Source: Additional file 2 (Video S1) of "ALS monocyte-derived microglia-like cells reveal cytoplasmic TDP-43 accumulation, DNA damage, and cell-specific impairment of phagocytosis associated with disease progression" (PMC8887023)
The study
The authors culture human blood mononuclear cells with IL-34 and GM-CSF to make monocyte-derived microglia-like cells (MDMi), and compare the form and function of cells from healthy donors and from people with amyotrophic lateral sclerosis (ALS).

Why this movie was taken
It is part of the basic functional testing of MDMi. Sonicated E. coli particles labelled with pHrodo were added to the cultures. pHrodo (red) fluoresces in acidic surroundings such as acidic phagosomes. Grey is phase contrast. Single panel, IncuCyte ZOOM live imaging, 10x objective. The text cites the movie where it describes MDMi from healthy volunteers, cultured 14 days; the caption does not name the donor. The printed clock runs from day 0, 0:00 to day 1, 0:00 (24 h) over 97 frames, so about 15 min per frame if evenly spaced; the methods mention hourly images for 15 h. Scale bar 200 µm; field 0.95 x 0.82 mm.

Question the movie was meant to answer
Do these cells take up the labelled particles, and if so, when, where and in how many cells does red signal appear?

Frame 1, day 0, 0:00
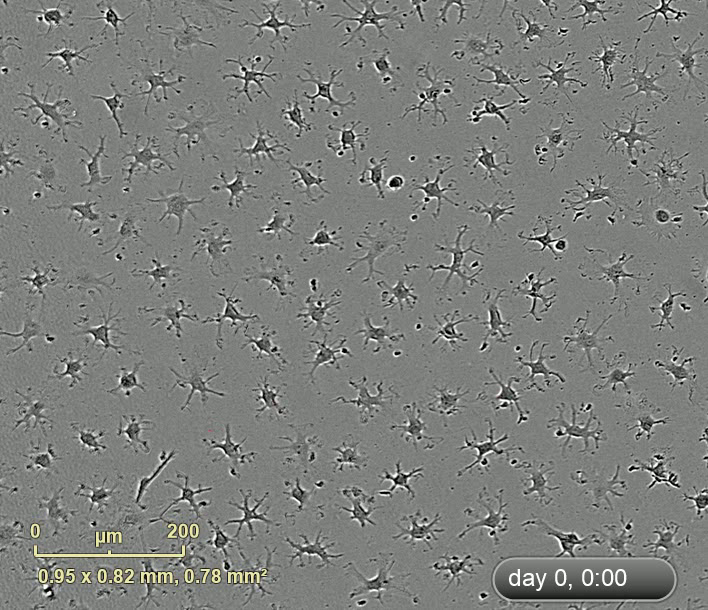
These are human blood monocytes that IL-34, which acts through the CSF1 receptor, and GM-CSF have pushed toward a microglia-like state. Most of the hundred-odd cells have a small body with several branched processes, spanning roughly 50 to 80 µm. They sit apart from one another with open substrate between them. A few are rounded, spread thin or rod-shaped, so the culture is not uniform.

The experiment probes phagocytosis. In macrophages and microglia generally, surface receptors bind bacterial material, actin drives membrane around it, and the sealed phagosome then fuses with endosomes and lysosomes while V-ATPase pumps in protons. pHrodo brightens as pH falls, so its signal should report particles that have been engulfed and have reached an acidic compartment. Binding or early uptake could precede it unseen.

At the clock's zero, the cells show essentially no pHrodo signal beyond barely detectable specks, so few if any hold acidified cargo yet. Small dark bodies lie beside many cells and along their processes, but phase contrast alone cannot separate E. coli particles from process tips or cell fragments. The branched shape is therefore the starting state against which later uptake, and any change of form, can be judged. Probably the processes will make many of the first contacts.

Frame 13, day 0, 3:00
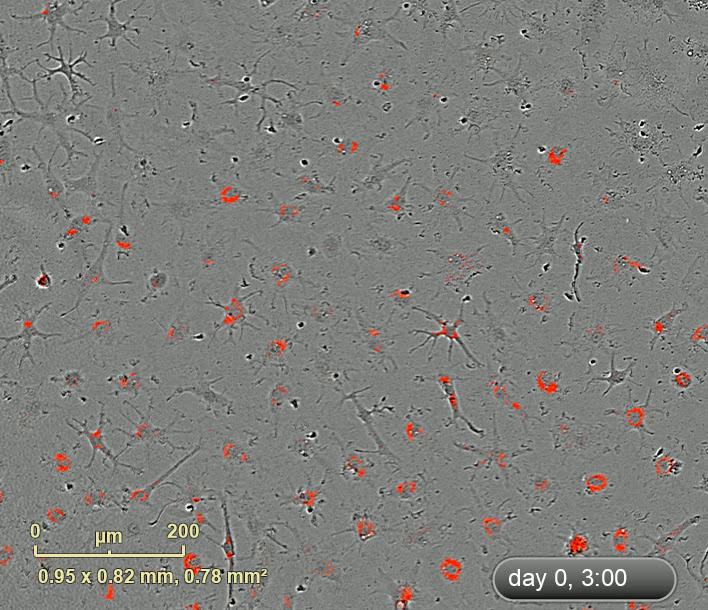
The MDMi are engulfing the E. coli particles and acidifying them within the first hours. Two or three cells show pHrodo signal by 0:15, a handful by 0:30, more by 1:00, and by 3:00 about 60% do, many of them more strongly. Loading is uneven across the culture: at 3:00 the lower third of the field holds over half of the signal and the upper third about a tenth, where thinly spread cells remain almost dark. Those cells may have met fewer particles or acidified them later.

In many positive cells, small clumps give way to arcs or rings around a dark centre, probably the nucleus. Phagosomes are probably carried inward along microtubules by dynein and fuse with lysosomes there. Because the signal lights up mainly in cell bodies, it cannot show whether processes made the first contacts.

Most cells flatten and lose their compact, branched outline, largely within the first hour and so before most carry signal, though some stay branched or elongate. Bacterial sensing, for example through TLR4, could drive this spreading, but so could recovery from handling, so the opening shape may not be a true resting baseline.

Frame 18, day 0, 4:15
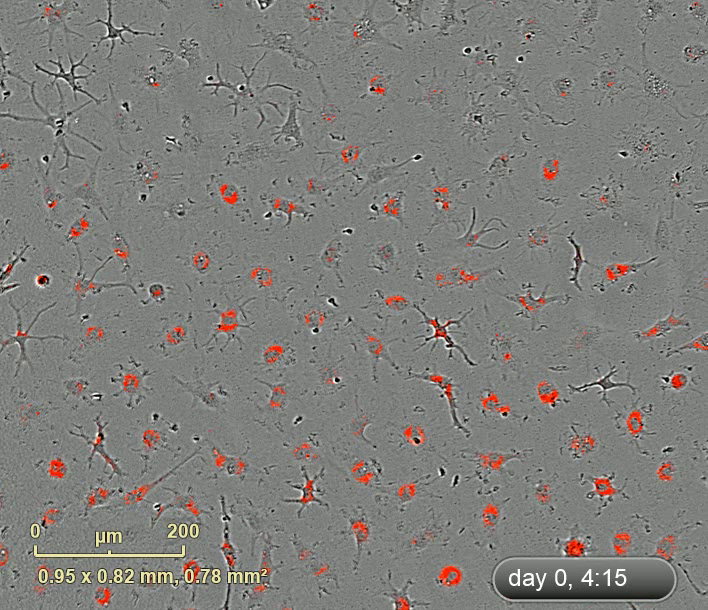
The MDMi keep acidifying E. coli cargo, and the response now reaches more of the population: well over half the cells carry pHrodo signal. Several of the thinly spread cells that were almost dark at 3:00 now show faint specks around the cell centre, so at least some were slow or lightly loaded rather than unable to take up particles. In one spread cell, sparse dim specks become brighter and more numerous over the hour, as expected if phagosomes acidify one after another and perhaps fuse.

Cell shape is more dynamic than my last note implied: flattening is not one-way. Some flat or rounded cells draw in and extend thick, distinct processes within 15 to 45 min, probably through actomyosin contraction and new actin assembly. This happens in loaded cells and in one that stays almost dark, while several well-branched cells remain dark and another is heavily loaded. Branching alone therefore does not predict cargo load here.

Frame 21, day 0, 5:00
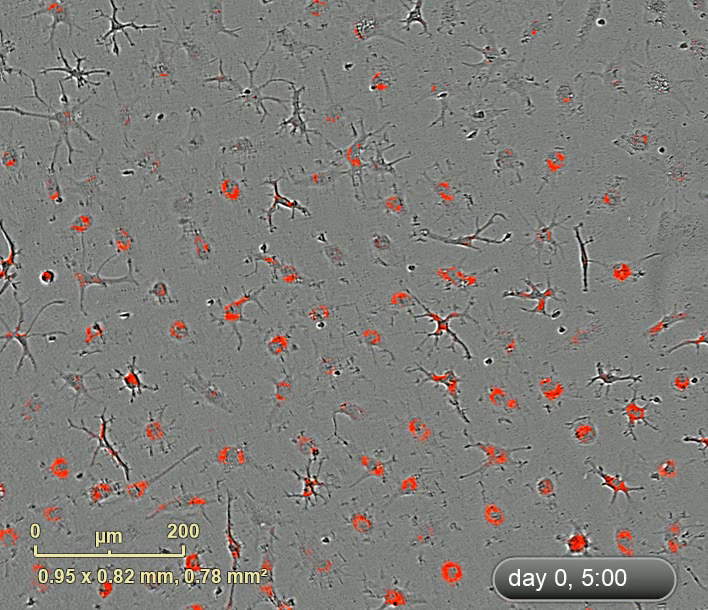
The MDMi now mostly rearrange cargo they already hold: the share of pHrodo-positive cells changes little over these 45 min, and the upper-right cells stay faint, so new recruitment has probably slowed.

Several loaded cells remodel. One flat cell with a ring of signal pulls into an angular body by 4:45, its signal extending into the bases of thick arms. Another gathers scattered specks into a compact perinuclear cluster by 4:30 and is rounded by 5:00, and a third condenses into a small, dark star. Actomyosin contraction probably reshapes the cell and carries its phagosomes along. Brighter signal in a contracted cell may therefore reflect crowding or a thicker cell as much as new uptake or a further pH drop.

A lightly loaded branched cell stretches to about 120 µm, while several branched cells remain almost dark yet keep moving their processes. Those cells are clearly active, so low signal does not mean they are inert; they may have met few particles or bind them poorly.

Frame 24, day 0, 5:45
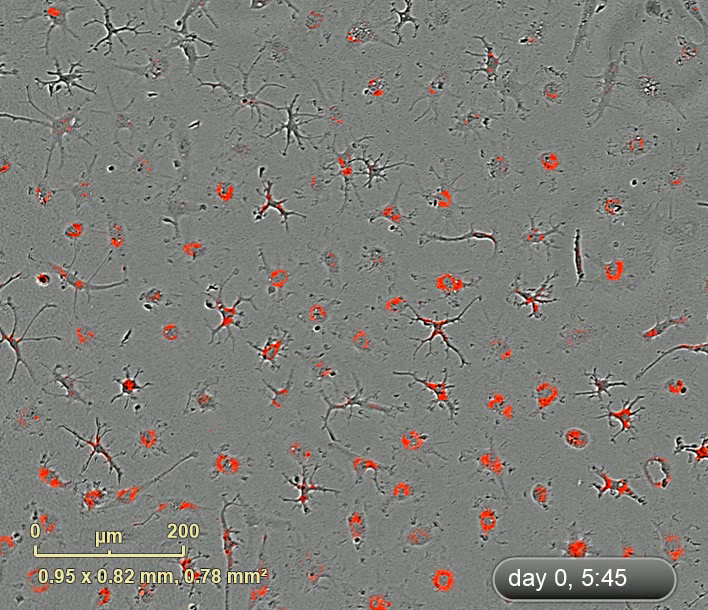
The MDMi keep acidified cargo while changing shape, and the pHrodo-positive share rises only slightly, supporting the idea that recruitment has slowed overall. It has not stopped everywhere: the late-loading upper third gains about a fifth more signal in these 45 min, while the already loaded lower part barely changes.

One loaded cell at the lower right changes abruptly. It is still compact at 5:30, with a small clear centre, then by 5:45 has a wide pale centre inside a thin rim, about 40 µm across, with only sparse signal at the edge. A large vacuole swelling from fused macropinosomes or phagosomes could push cargo outward, but rapid flattening or early injury could look similar. Its later fate should help separate these.

Remodelling also runs both ways: one loaded cell withdraws its long arms by 5:30 while keeping its central cargo, whereas a pale, spread cell near the top becomes sharply branched with almost no signal. Cargo therefore neither prevents retraction nor seems necessary for branching; local adhesion and Rho-family control of actin probably set these shapes.

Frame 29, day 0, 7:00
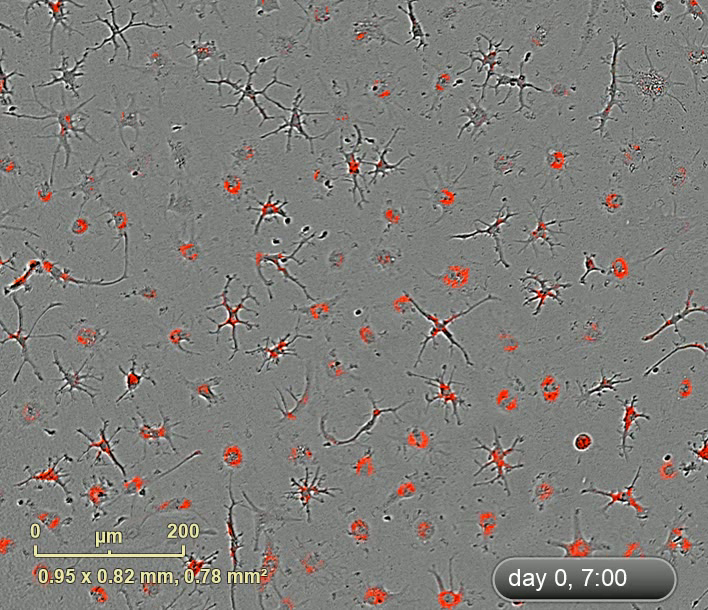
The MDMi hold a fairly steady acidified load while continuing to remodel; the pHrodo-positive share changes little, so these 75 min add no clear new wave of uptake. The pale-centred cell at the lower right narrows by 6:00 to 6:15 and is compact by 6:30, its pHrodo signal again concentrated in a small body. That recovery argues against lethal injury and fits a transient vacuole or a brief spreading episode, though neither is proven.

A nearby loaded cell does something different: it rounds up by 6:30 and stays a phase-bright sphere to 7:00, its signal retained. It has probably loosened its adhesions, which could precede detachment, death or re-spreading; no division or blebbing is visible.

Elsewhere, a flat loaded cell becomes a star with thick arms by 6:30 and keeps them, while a weakly labelled rod-shaped cell shortens into a small, three-armed form. Near the top right, faint spread cells sharpen into branched cells with little signal, again separating branching from cargo load.

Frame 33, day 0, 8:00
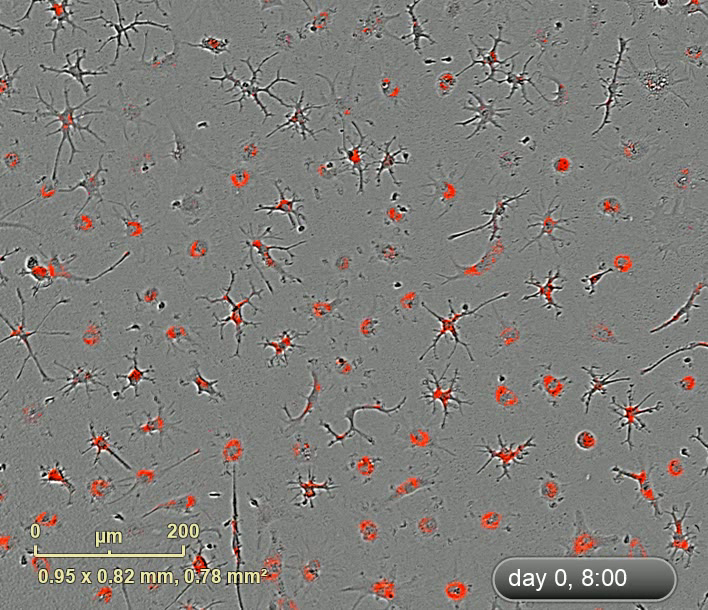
The MDMi still hold acidified cargo, and the pHrodo-positive share changes little, so this hour again shows redistribution more than recruitment, although the upper third of the field still gains about an eighth more signal. One flat, loaded cell near the centre-right polarises: its ring of signal loosens by 7:15 to 7:30, then its body stretches to about 90 µm and shifts roughly 40 µm, with cargo strewn along it. Actin-driven protrusion and rear contraction probably move the cell, while its phagosomes follow cell shape and microtubule tracks. Perinuclear gathering is therefore reversible. Another cell, at the upper right, does the opposite, condensing its ring into a compact spot by 7:30 to 7:45.

The rounded cell remains a phase-bright sphere, its signal now mostly to one side. It has held on for 90 min without visible division, blebbing or detachment, so its fate is still open.

At the left, a loaded cell pulls back the long, curved process that reached toward its neighbour, probably after losing adhesion at the tip. Nearby cells keep their branches, so this retraction looks local.

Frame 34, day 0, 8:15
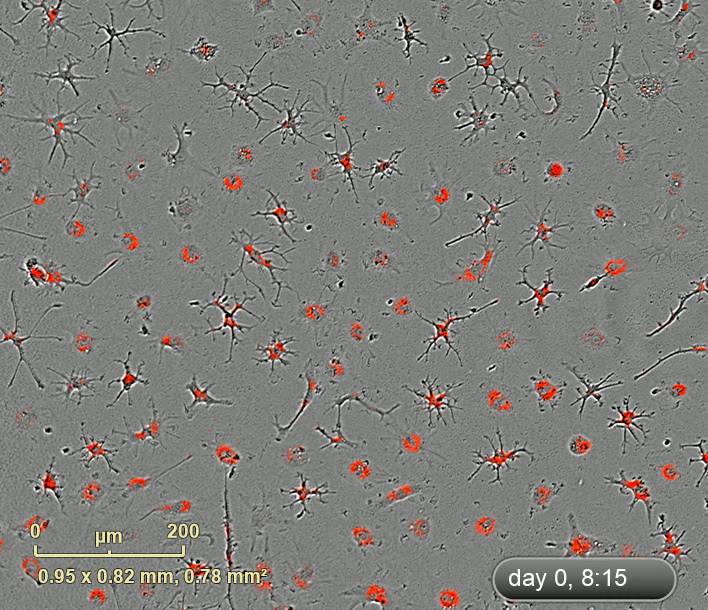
The MDMi keep their acidified cargo and continue to reshape their edges; the pHrodo-positive share does not visibly change over these 15 min, so there is no sign of new recruitment.

The rounded cell may be starting to leave its spherical state: its bright rim weakens and its outline becomes slightly uneven, while the signal stays on one side. Renewed adhesion and early re-spreading could do this, but so could early blebbing, so its fate remains open.

Below it, a loaded elongated cell draws its cargo-filled body into a broader, knobbly mass with short arms, probably by actomyosin contraction. The polarised centre-right cell becomes shorter and wider, so its stretch looks like a brief episode rather than sustained migration. Nearby, a small three-armed cell slims into a spindle, its tip at the edge of a ring-loaded neighbour. They probably touch, but no cargo transfer is visible.

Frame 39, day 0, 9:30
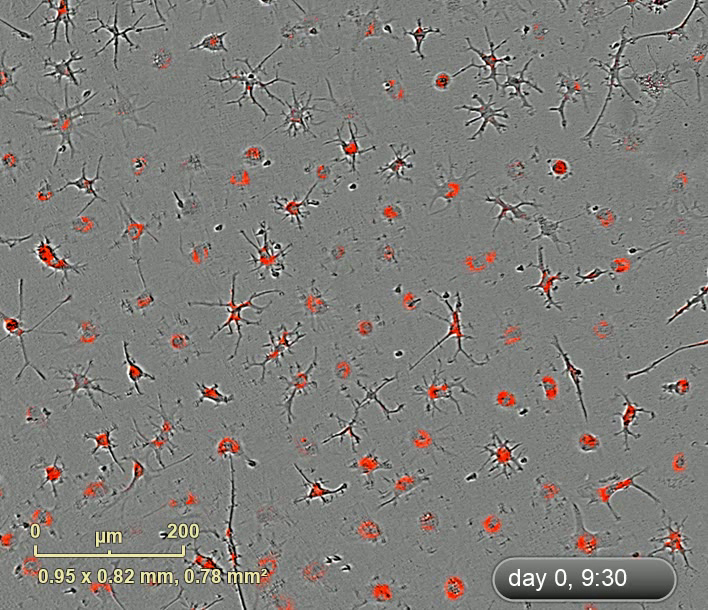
The MDMi keep their acidified cargo while switching shape, and the pHrodo-positive share looks steady, but one cell loses its signal. At the right, a well-loaded star dims after 8:45, keeps roughly half its signal at 9:15 and has essentially none at 9:30, when only a pale outline remains. No matching signal appears beside it, so lysosomal leakage or early lytic death fits better than transfer to a neighbour, though no death marker was used.

The rounded cell flattens by 8:30, becomes a phase-bright sphere again at 8:45, then turns compact and slightly angular without losing its signal. This weakens the early-death reading for that cell and shows that 8:15 did not begin a lasting re-spreading. Below it, the knobbly cell re-extends within 15 min and later carries its cargo in separate clumps along a broad, armed body, so phagosomes follow the cell as it reshapes.

A nearby, almost dark branched cell holds three arms until 9:15, then becomes a spindle about 115 µm long. Another, well loaded, loses its radial arms, while a third gathers its cargo centrally and stays star-shaped. Actin and adhesion are probably rebalanced cell by cell.

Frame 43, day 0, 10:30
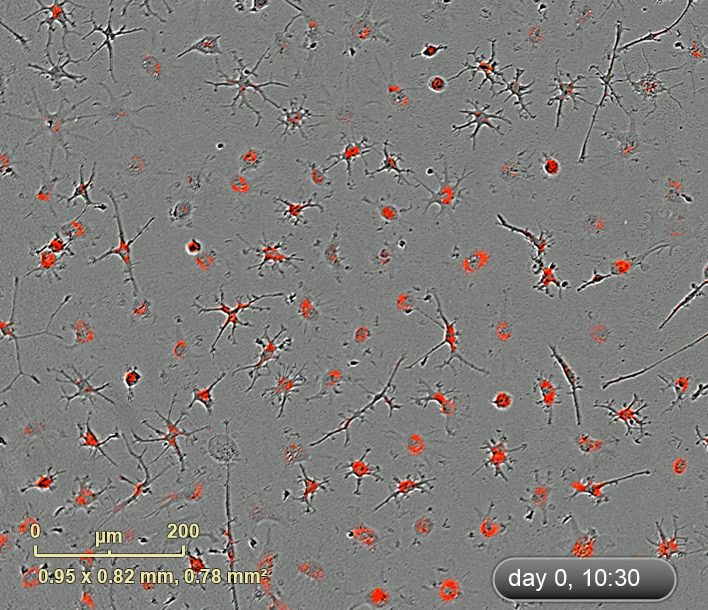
The MDMi still hold acidified cargo at a broadly steady pHrodo-positive share, but individual fates now diverge. The formerly rounded cell flattens from 10:00, and by 10:30 is low and elongated with its cargo in separate clumps. This is real re-spreading, which fits temporary loss of adhesion rather than death. A loaded neighbour nearby does the reverse, becoming a phase-bright sphere by 10:15.

Two cells change more seriously. The star that went dark at 9:30 is a small granular ring at 9:45 and no longer recognisable at 10:00, as a neighbour extends across its place; clearance is possible. A heavily loaded cell at the top of a long process keeps its ring of signal to 10:00, then by 10:15 is a pale, granular disc about 40 µm wide with about 1% of it. Lytic death or lysosomal rupture would abolish the acidity pHrodo needs; cargo expulsion is less likely but possible. Such losses help lower the summed signal of the lower third by about an eighth.

A small, round loaded cell on the left travels roughly 250 µm in the hour, fastest in the last 15 min. It may be crawling or drifting while loosely attached.

Two nearly dark branched cells align end to end, about 170 µm long in all; contact is likely, fusion unproven.

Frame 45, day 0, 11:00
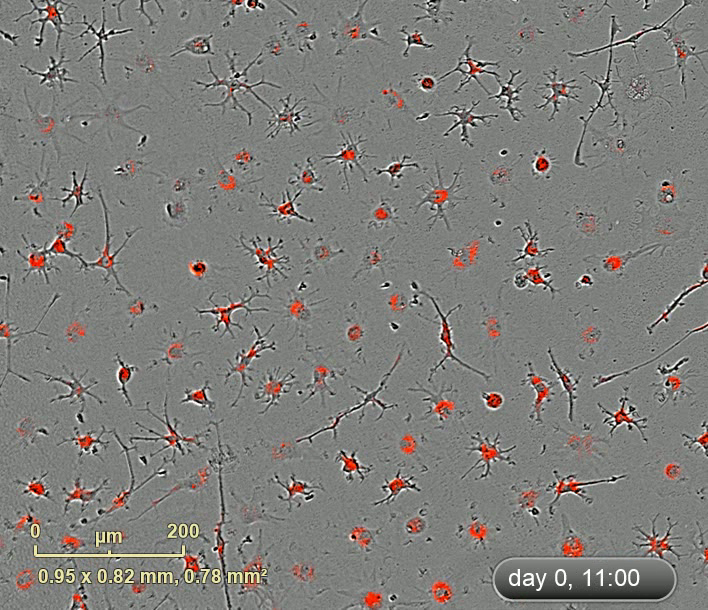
The MDMi keep their cargo at a roughly steady pHrodo-positive share, but another cell now loses its signal. At the upper right, a weakly labelled branched cell has had a coarsely granular body since at least 4:15, so its granularity, probably vesicles or vacuoles, is not new damage. Its faint specks, which had built up slowly until 10:30, are almost gone by 11:00, and most of its processes thin to faint lines. Loss of vesicle acidity, extreme flattening or early injury could explain this. The earlier disc at the lower left breaks into an irregular remnant at 11:00 instead of recovering, which strengthens the lytic-death reading there. Neither cell was followed with a death marker.

The small, round loaded cell on the left stops its fast travel: it overlaps a flat, loaded cell by 10:45, and at 11:00 only one compact, rounded body is visible. Adhesion with overlap, engulfment or fusion could each explain this.

The re-spread cell at the lower right keeps flattening, its cargo becoming dim and scattered, probably thinned out, though a pH rise is possible. The rounded neighbour stays spherical and loaded. Nearby, a small spindle draws in to a compact body, and another cell trades its long arm for short branches, probably through adhesion release and contraction.

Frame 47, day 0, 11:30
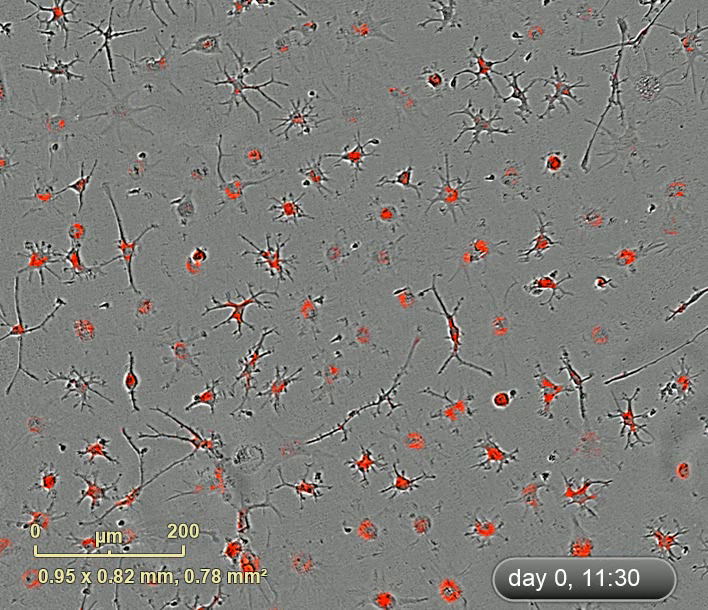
The MDMi keep their acidified cargo at a steady pHrodo-positive share while some rapidly dismantle long processes. At the lower left, a process spanning roughly 250 µm disappears by 11:15, leaving loaded, compact bodies near its lower part. Tip detachment followed by actomyosin recoil would explain that speed. At the lower right, a long arm thins by 11:15 and is gone by 11:30, replaced by short branches with cargo reaching into their bases. A flat loaded cell near the upper left does the reverse, extending a new process by 11:15.

The small travelling cell appears again as a compact body beside a flat patch of signal, so overlap now looks likelier than the fusion or engulfment I left open at 11:00.

The upper-right granular cell still shows almost no signal, but thin radial processes remain around it, so it may be alive and very flat with poorly acidified vesicles. The lower-left remnant is vesicular and unlabelled, which fits death. The loaded sphere at the lower right persists without division or clear blebbing.

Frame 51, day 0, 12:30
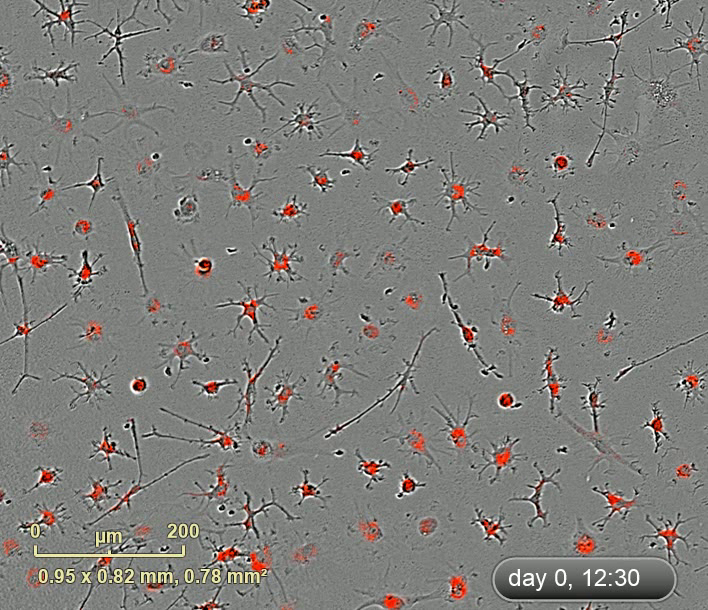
The MDMi keep a broadly steady pHrodo-positive share while still switching between adhesive states, so this hour again shows remodelling more than recruitment. At the lower left, a loaded spindle draws in within 15 to 30 min and is a phase-bright sphere by 12:15, signal retained. It joins the persistent sphere at the lower right, so rounding recurs and is not death by itself.

The re-spread cell at the lower right stays thin and dim, then elongates by 12:15 into a strip about 145 µm long by 12:30. Protrusion at opposite ends probably stretches it.

Below it, a flat cell narrows to a crescent, then becomes branched by 12:15 with about a third of its 11:30 signal. Crowding should have brightened it, so phagosome pH rise, cargo loss or a focus shift are possible.

The lower-left vesicular remnant shrinks and now carries specks of signal beside a loaded flat neighbour. Overlap or clearance by that neighbour could explain this; survival is not excluded. The upper-right granular cell still carries almost no signal, but its radial processes become distinct again by 12:15 to 12:30, which fits a living, thinly spread cell better than a remnant.

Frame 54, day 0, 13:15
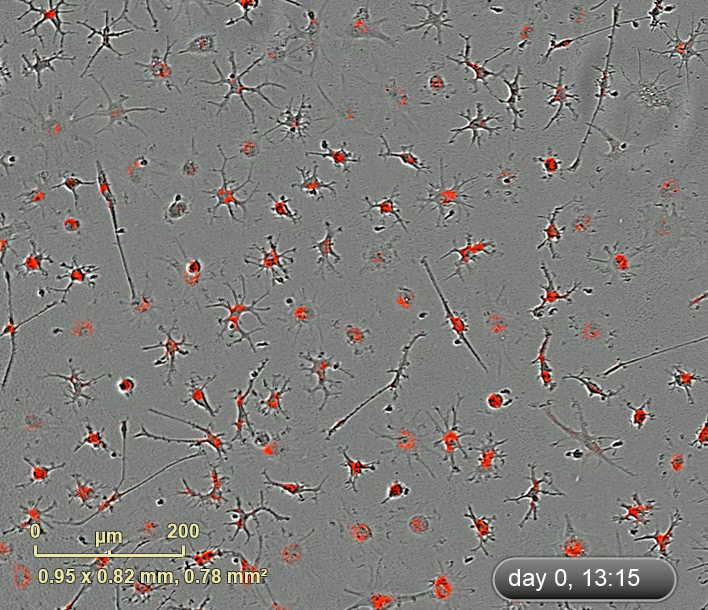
The MDMi keep a steady pHrodo-positive share, so recruitment still looks slow, but one loaded spindle at the left shows how far cargo can travel with its cell. Its body and signal advance roughly 50 µm toward one end in 45 min, while it lengthens from about 150 to 195 µm and leaves a long trailing process. Front adhesion and actomyosin contraction probably pull the body forward before the rear lets go.

Elsewhere, a loaded star near the bottom becomes bipolar by 13:00, keeping central cargo. At the lower right, a branched cell loses its stalk by 13:00 and then narrows; the thin strip below remains spread and almost dark. Both loaded spheres persist.

The lower-left vesicular remnant overlaps signal at 13:00, but is nearly dark beside a compact bright patch at 13:15. This favours overlap with the loaded neighbour over acidified cargo in the remnant; its clearance is not seen. The upper-right disc stays granular.

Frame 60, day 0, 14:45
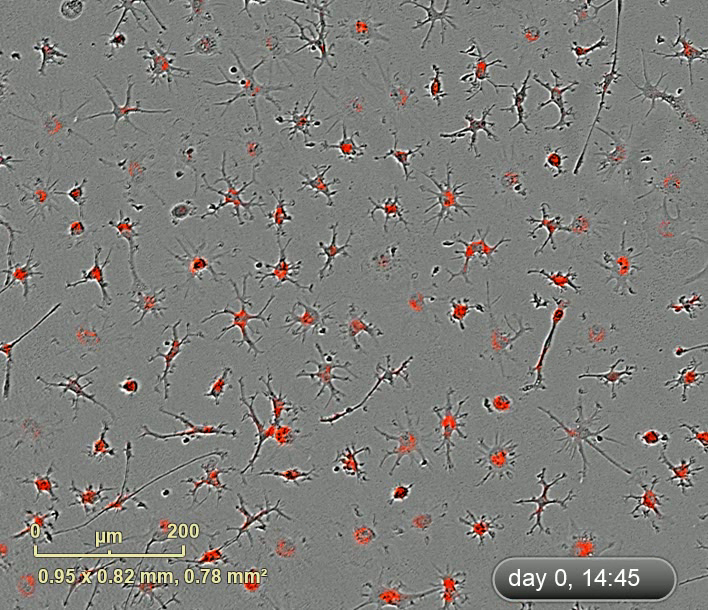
The MDMi keep a roughly steady pHrodo-positive share, and long cells now collapse one end at a time. Near the centre, a loaded spindle about 175 µm long loses one process by 14:00, draws in the other over the next 45 min and becomes a compact, short-branched cell. Sequential adhesion release with actomyosin contraction would fit. The left spindle reverses: its far end lets go and, after 14:00, its loaded body moves back roughly 70 µm along its former trailing process. That rear adhesion therefore held, and the earlier advance was not lasting migration.

At the upper right, the granular cell's vesicle-rich material streams toward the field edge from 13:30. By 14:45 it forms a broad, granular tail with faint new signal near its far end, leaving a smooth, branched part where the disc had been. The granular body probably moves away and trails that branched part behind it, so the cell is very likely alive.

Two loaded cells at the right meet end to end from 13:30, then separate by 14:45, arguing against fusion. The dim strip below them becomes branched without gaining much signal. The lower-left remnant is no longer distinguishable among converging loaded cells; clearance or simple concealment could explain this.

